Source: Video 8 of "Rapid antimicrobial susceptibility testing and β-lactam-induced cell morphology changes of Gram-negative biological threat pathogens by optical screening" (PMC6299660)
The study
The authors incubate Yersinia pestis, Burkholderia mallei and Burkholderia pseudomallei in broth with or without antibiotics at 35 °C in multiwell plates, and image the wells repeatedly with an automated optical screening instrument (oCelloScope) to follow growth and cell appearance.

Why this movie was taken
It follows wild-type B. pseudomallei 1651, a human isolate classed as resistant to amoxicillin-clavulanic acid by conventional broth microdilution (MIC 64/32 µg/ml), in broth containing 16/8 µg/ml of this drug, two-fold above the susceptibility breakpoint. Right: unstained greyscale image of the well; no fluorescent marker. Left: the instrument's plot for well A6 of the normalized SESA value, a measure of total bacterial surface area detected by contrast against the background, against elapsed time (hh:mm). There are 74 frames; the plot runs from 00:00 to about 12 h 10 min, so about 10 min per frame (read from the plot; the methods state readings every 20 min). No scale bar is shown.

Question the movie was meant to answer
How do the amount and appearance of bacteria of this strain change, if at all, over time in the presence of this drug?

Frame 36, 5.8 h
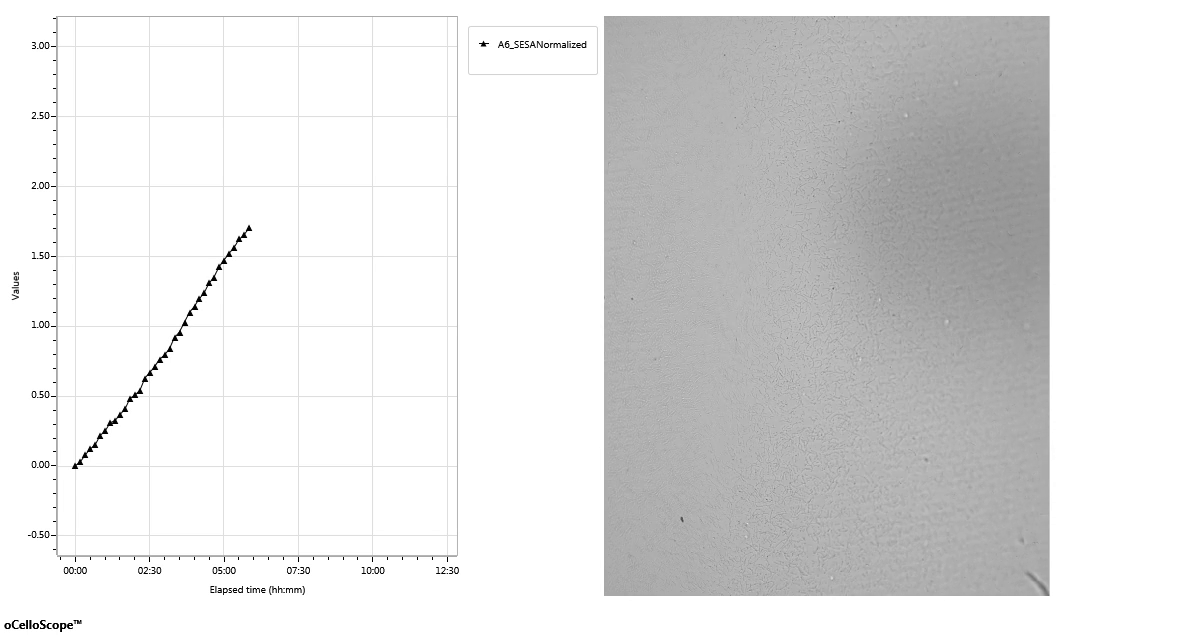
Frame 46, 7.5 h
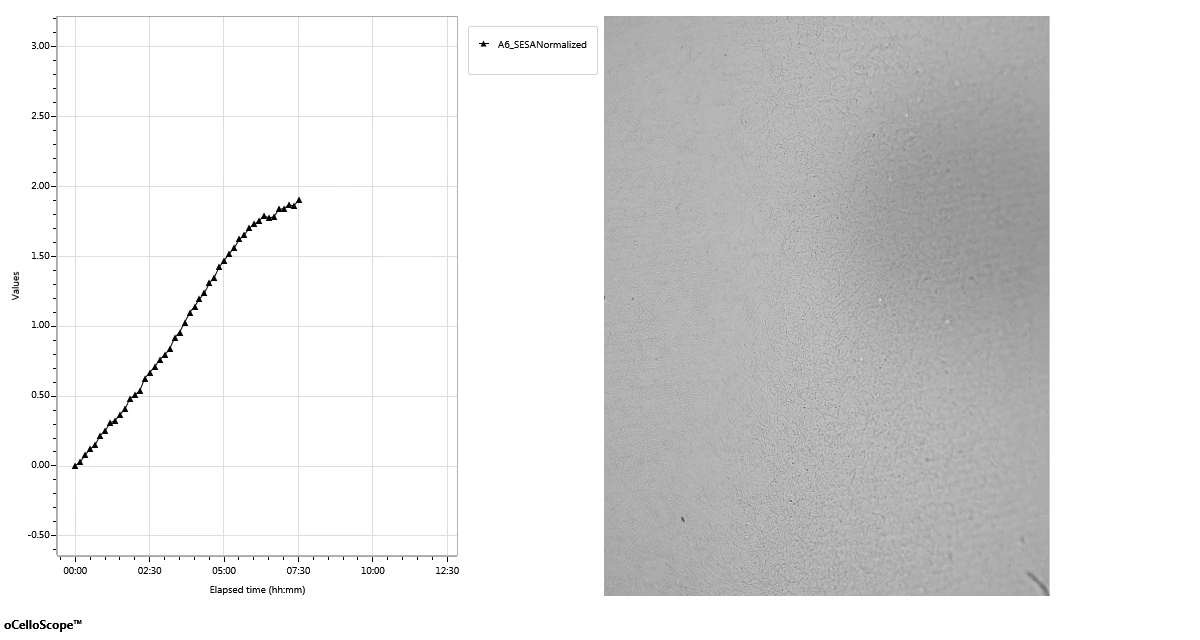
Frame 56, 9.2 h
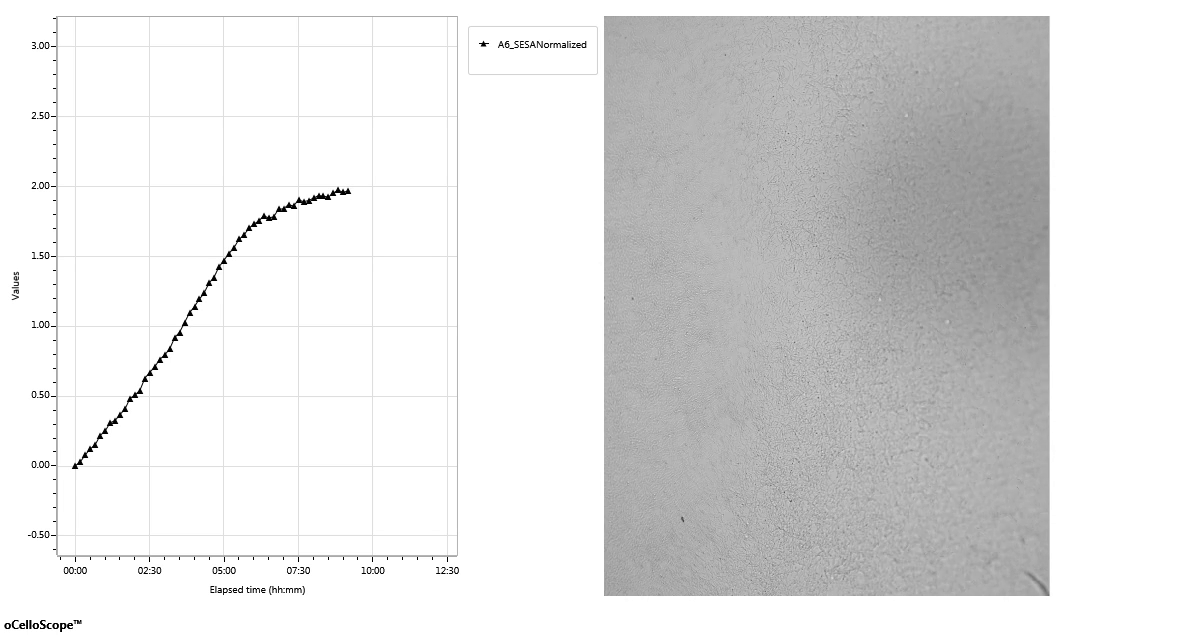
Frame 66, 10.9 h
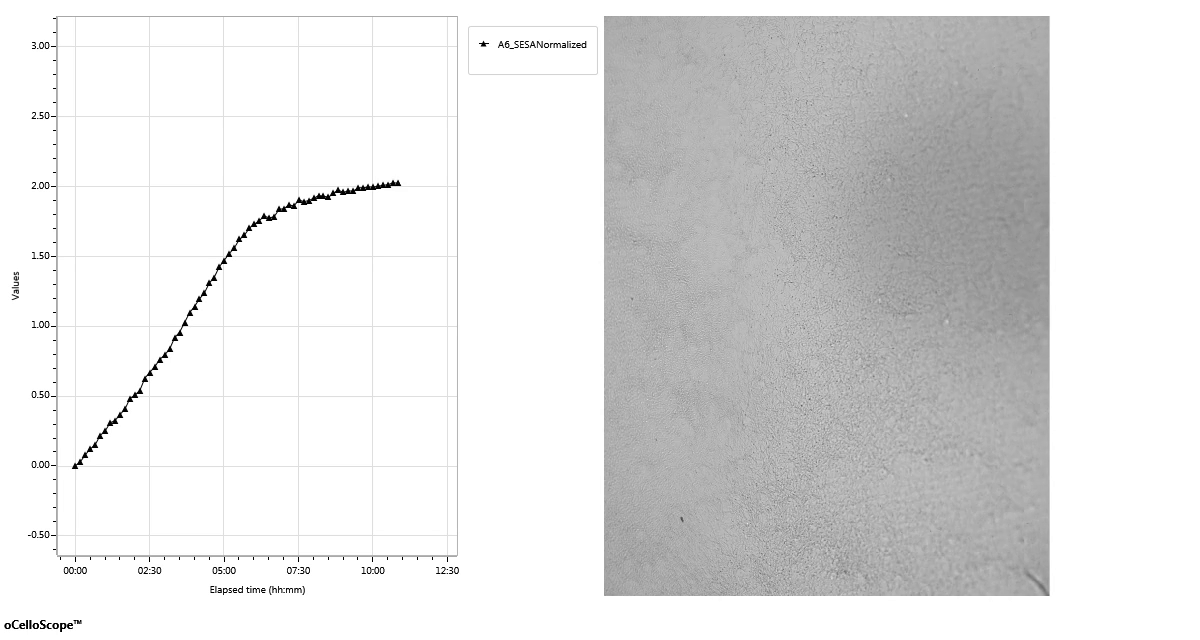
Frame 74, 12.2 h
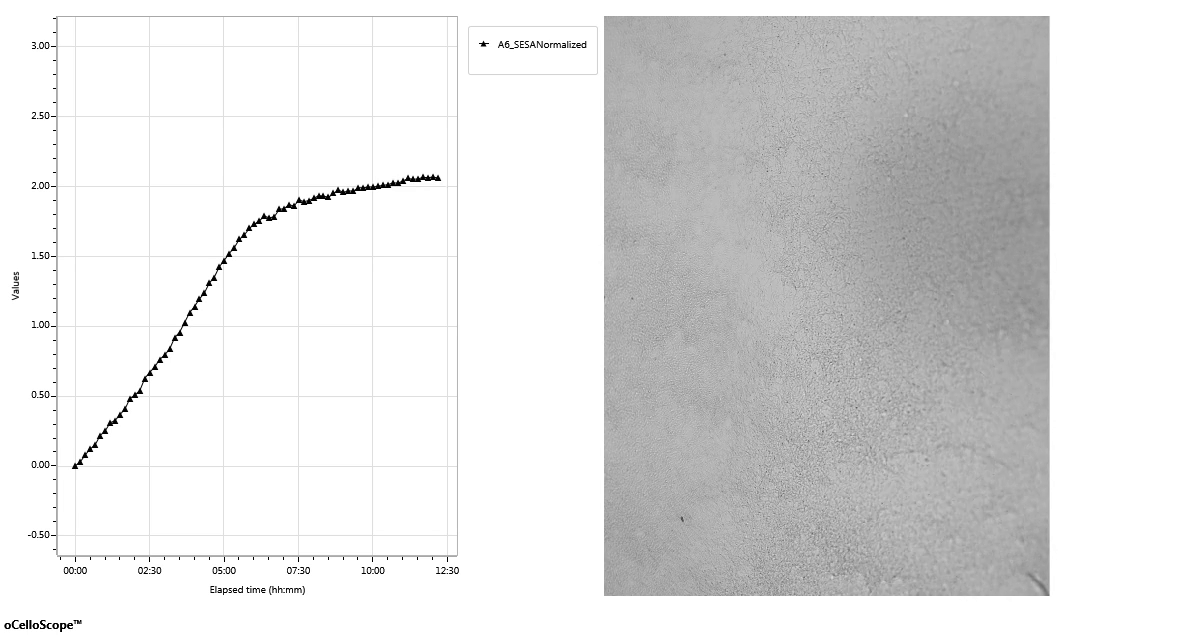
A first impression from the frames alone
SESA plateaus near the untreated value although the broth hardly darkens. SESA bends near 1.8 and ends at about 2.06, while the well image stays nearly as bright as earlier. The notes measured about 1% loss of light from 4.2 to 12.2 h here and about 16% in the untreated well, which ends at a similar SESA. The plateau is therefore probably a ceiling of the surface measure, reached early because filaments cover the imaged layer, and not a normal stationary phase. If so, endpoint SESA cannot rank biomass between treated and untreated wells, and partial inhibition could be missed. Settled tangles that shade the well less are an alternative.

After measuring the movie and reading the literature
Same growth score, far less cloudy drug-treated well
In one drug-treated and one untreated well of the same bacterium, the 12-hour growth scores nearly match although the treated well blocks far less light, so in these movies the score does not tell how cloudy a well has become; whether the treated well holds less bacterial mass is untested.

No optical density, mass or viable count exists for these wells, and each condition is one well, so the cause stays open.

What is seen is solid. Resistant Burkholderia pseudomallei 1651 with amoxicillin-clavulanate bends at a score of 1.74 at 6.2 h and ends at 2.06, losing 0.9% of its light from 4.2 to 12.2 h. The untreated well ends at 1.99 and loses 16.5%. Corrected for a shared brightening of about 4%, final attenuation is about 0.014 against 0.093.

The score is not a measure of light blocked. In the four of six wells that reach 1.98, light remaining ranges from 84% to 101%. The one untreated ATCC 23343 well holds 2.0-2.1 from 5 to 9 h and ends at 1.89 while light falls from 97% to 40%. It has clumps, no drug and no filaments. The source's Figure 3 also shows resistant JB039 levelling near 2 with short cells. A plateau near 2 therefore needs no filaments.

The score appears logarithmic: log dark area fits it better than dark area in six of six wells at one threshold and five of six at a lower one. The treated 'plateau' is then about a twofold rise.

Did the treated well really slow? Filaments leave gaps at the bend, and the dark fraction rises later in all nine zones. Its end value matches about 2.5 stacked copies of the bend frame, which favours slowing and speaks against a layer already covered by filaments. However, the same test finds only 2-4 copies in untreated ATCC, where attenuation rose about 25-fold, and it also under-reads the other two wells of 1651. It cannot exclude hidden growth. All three wells of 1651 bend at 1.74-1.80, as a partial ceiling would predict, and the treated starting attenuation is too small for a fold change. I put real slowing at 55% and a ceiling at 35%.

The brightness gap may reflect less biomass or settled tangles that shade less. The treated score exceeds the untreated one from 4 h onward, which is against simple inhibition.

The paper reports filaments read as growth and plots similar plateaus for ceftazidime; its text does not compare score with darkening. The nearest paper, PMC7364477, already says area cannot separate elongation from division, and PMC7269485 already pairs area with absorption. What is left is the measured mismatch, a modest methodological case. Mixed optical density and dry mass at 6, 9 and 12 h, with replicate wells, would decide.

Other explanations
Cause of the plateau in the treated well:
A. Score ceiling from crowding or overlap, growth continuing (first reader): about 35%. For: common bend value in 3 of 3 wells of 1651; ceiling in ATCC no drug; doubling raises the dark fraction only 1.6-fold at the bend; stacking test blind to growth in that dense well. Against: gaps at the bend, rising dark fraction, little darkening (1 of 1 well). The narrower 'filaments cover the layer by the bend' is contradicted by the gaps.
Other causes of the plateau: about 10%.
Cause of the brightness gap (may act together):
B. Settled tangles shade less per unit mass: about 45%. For: in-focus filaments and tangles; light per SESA differs between the 2 untreated strains too (0.843 and 0.974 at 1.98). Against: no direct test.
C. Less biomass in the treated well (partial inhibition): about 45%. For: end attenuation 0.014 against 0.093. Against: its SESA was higher than untreated from 4 to 12 h (1.16 against 0.98 at 4.2 h; 2.06 against 1.99 at the end) and its early slope steeper; well positions differ.
D. Lamp drift or auto-exposure: below 5%. Drift about +4%; untreated loss 16%; ATCC falls to 0.40 so exposure is not auto-levelled.

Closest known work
Nearest: PMC7364477 (opened at passages), same laboratory, instrument and strain: surface-area growth values could not tell elongation from division; Bp1651 filaments in sub-inhibitory AMC in exponential phase and normal cells return in stationary phase. Left as new: the size of the mismatch between score and light loss. PMC4632676 (passages): E. coli, SESA cannot distinguish filamentation from growth and the SEAL length measure fails when cells overlap at high density. PMC7269485 (passage): uses background corrected absorption and SESA maximum together as cutoffs, so a complement to area is already in practice. PMC4655009 (passages): SESA from image stacks; no ceiling in the passages read.

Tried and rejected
Linear reading of the axis (loses in 6 of 6 wells at 3% threshold; wins in one of 6 at 2%). Complete coverage at the bend. Lamp drift, auto-exposure, repeated frames. My own earlier statement that the stacking test shows the treated well truly slowed was withdrawn as proof: the test fails as a growth detector in untreated ATCC. A first measuring script failed on panel detection and was replaced by fixed crops. Six searches found no paper stating a SESA ceiling; they match titles and abstracts only.

